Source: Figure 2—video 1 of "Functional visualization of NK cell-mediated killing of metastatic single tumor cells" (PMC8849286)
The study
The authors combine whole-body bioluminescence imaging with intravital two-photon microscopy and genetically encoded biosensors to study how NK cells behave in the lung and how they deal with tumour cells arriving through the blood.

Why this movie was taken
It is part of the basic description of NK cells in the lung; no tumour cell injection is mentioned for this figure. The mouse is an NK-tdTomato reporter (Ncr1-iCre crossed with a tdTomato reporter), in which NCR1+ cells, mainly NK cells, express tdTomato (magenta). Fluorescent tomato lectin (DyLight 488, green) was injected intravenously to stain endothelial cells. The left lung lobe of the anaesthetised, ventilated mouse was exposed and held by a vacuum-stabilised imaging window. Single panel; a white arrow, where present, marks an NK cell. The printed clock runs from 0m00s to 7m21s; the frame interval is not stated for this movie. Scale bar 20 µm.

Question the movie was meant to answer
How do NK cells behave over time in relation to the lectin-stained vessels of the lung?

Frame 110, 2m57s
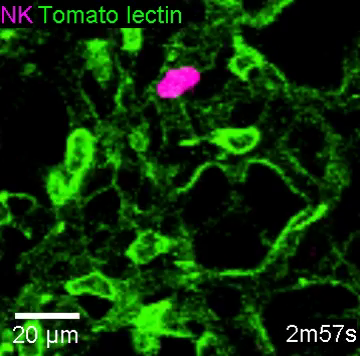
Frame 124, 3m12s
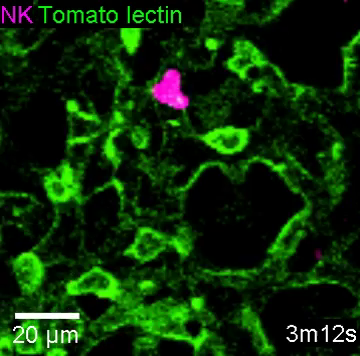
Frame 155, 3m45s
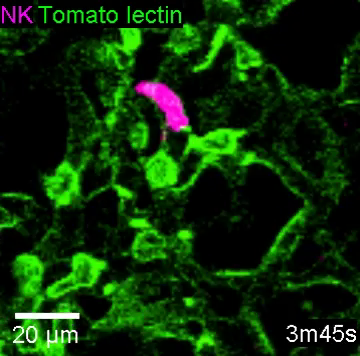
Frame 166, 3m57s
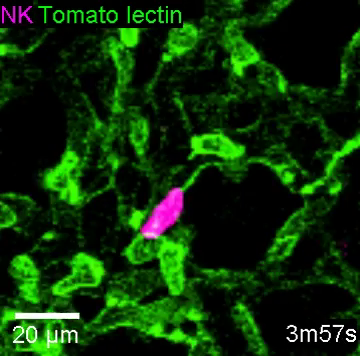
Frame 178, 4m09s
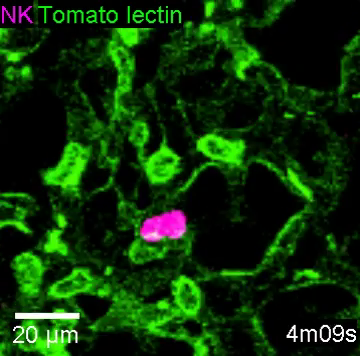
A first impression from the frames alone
Rimmed lectin-bright, tdTomato-negative cells become more numerous during the recording. Seen: early frames show few clear rimmed cell bodies, mostly above the large alveolus and at the lower left. From about 3 min on, many occupy the field at once, and they are prominent to the end. Inference: leukocytes, perhaps neutrophils or monocytes, may be accumulating in the imaged capillaries because of surgery, ventilation, suction, laser exposure or lectin itself. If so, NK behaviour here may reflect a progressively crowded, activated bed and not strict steady state. Better labelling or a depth change could also reveal more cells.

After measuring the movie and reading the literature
Unlabelled blood cells fill lung capillaries, then plateau
In one small patch of one mouse lung, lectin-coated cells without the NK-cell reporter rise from about three to about eight within roughly two minutes and then stay near nine while individual cells come, hop and go, so crowding does not keep increasing; the cell type and the cause are untested.

Two tests the claim needs cannot be run: identity (no leukocyte marker) and cause (no unimaged field, lectin-free or suction-free control). The result rests on one field of one mouse, and none of three other movies opened can repeat it.

What is seen is that green-rimmed cells lacking the NK reporter become more numerous early and then stop increasing. My partly blinded count goes from 3 at 9-33 s to 8 at 105 s, peaks at 11 and ends near 8. A fixed high threshold gives 3.3 rising to 8.4 and falling to 6.4; a low threshold, plain or bleach-scaled, shows no rise in number, although area rises. "Progressively crowded" is thus not supported.

The printed clock contains a spurious minute. The 128 images at 3 s span 381 s, and the arrowed NK cell stays 309 s by image count, as in Fig 2C.

How do the cells appear? Of 23 detected appearances, inspected one by one, 9 are clear step-like arrivals, 6 crawl or slide in, and 8 are dim or brief. Two of the 9 seem to be hops within the field, leaving 7 probable entries. Of 22 disappearances, 6 are probable exits. Entries exceed exits in the first third, 3 to 1, and not in the middle, 2 to 4. This fits lodging and release of circulating cells, but numbers are small and classification was not blind.

Visibility contributes: endothelial signal falls 31%, the focal plane moves slightly, and arrival brightness tends upward (p 0.07), although passing objects do not brighten.

Why the field began sparse is unknown. Steady turnover gives such a start with probability 0.01-0.04, which counts against chance, softened by selection of field and trend. I favour ordinary turnover at about 55%, visibility 20%, procedure-driven recruitment 15%, focus 8%.

The paper shows these cells in Fig 2B, C and E without discussing them in the passages read. Its supplement places lung NK cells in vessels and shows that NCR1+ cells are 7.6% of lung CD45+ cells, so abundant other leukocytes are expected. Tethering, crawling and transit of marginated neutrophils in lung are known, and the nearest paper counts labelled neutrophils over an hour under a suction window. What remains is a modest new example with unidentified cells. It gives no ground for revising the NK findings.

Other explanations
(1) Recruitment driven by surgery, suction, ventilation, laser or lectin, about 15%. For: early threefold rise, poor fit of a stationary model. Against: plateau and exits. Untested: no control field or pre-imaging baseline.
(2) Better visibility from falling endothelial signal or rising cell label, about 20% as the main cause. For: endothelium -31%, flat counts at the lowest threshold with and without bleach scaling; arrival brightness rho 0.39, p 0.07; 8 of 23 appearances dim or flickering. Against: bright area rises at fixed thresholds; transients do not brighten; 7 probable entries are step-like.
(3) Focus or depth change, about 8%. For: alveolus -9%, drift, falling correlation; several dim bodies near the top edge flicker. Against: same vessel skeleton; step-like entries.
(4) Splice or other artefact, about 2%: the clock jump is a label error.

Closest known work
Nearest: PMC11615809 (opened, passages). Same: intravascular leukocytes counted over time in ventilated mouse lung under a suction window. Different: anti-Ly6G-labelled neutrophils, five fields per time point, n = 4 mice per group, 60 min; control 2.37 and nanoparticle 6.01 per 10^4 um2 at 60 min. What is left as new is only a minutes-scale, lectin-outlined count in one field, without cell identity.
PMC8089477 (opened, passages): cites tethering, crawling and adherent neutrophils in steady-state lung capillaries and transit times of 2 s to 20 min; argues the marginated pool is unlikely to be a preparation artefact. Different: identified cells, bacterial challenge.
PMC7843704 (opened, passages): review noting that suction windows disturb perfusion effects and may cause shear injury. Different: no such count.
PMC8584019 (not opened; title and opening only): compares vascular lectins. No paper counting i.v. tomato-lectin-coated leukocytes over minutes in lung was found in 10 searches.

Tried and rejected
Ring template matching failed: 66-89 peaks per image, mostly in empty alveoli, so it cannot find cells I can see. Threshold 110, plain and bleach-scaled, shows no rise in number and is reported as contrary evidence. The raw event totals 23 and 22 overstate turnover: on inspection only 7 and 6 are probable entries and exits. My earlier statement that new cells generally appear in one step is narrowed accordingly. Following one cell for label uptake is limited by saturation. Searches for lectin labelling of leukocytes or time controls in lung gave no direct match beyond PMC11615809.

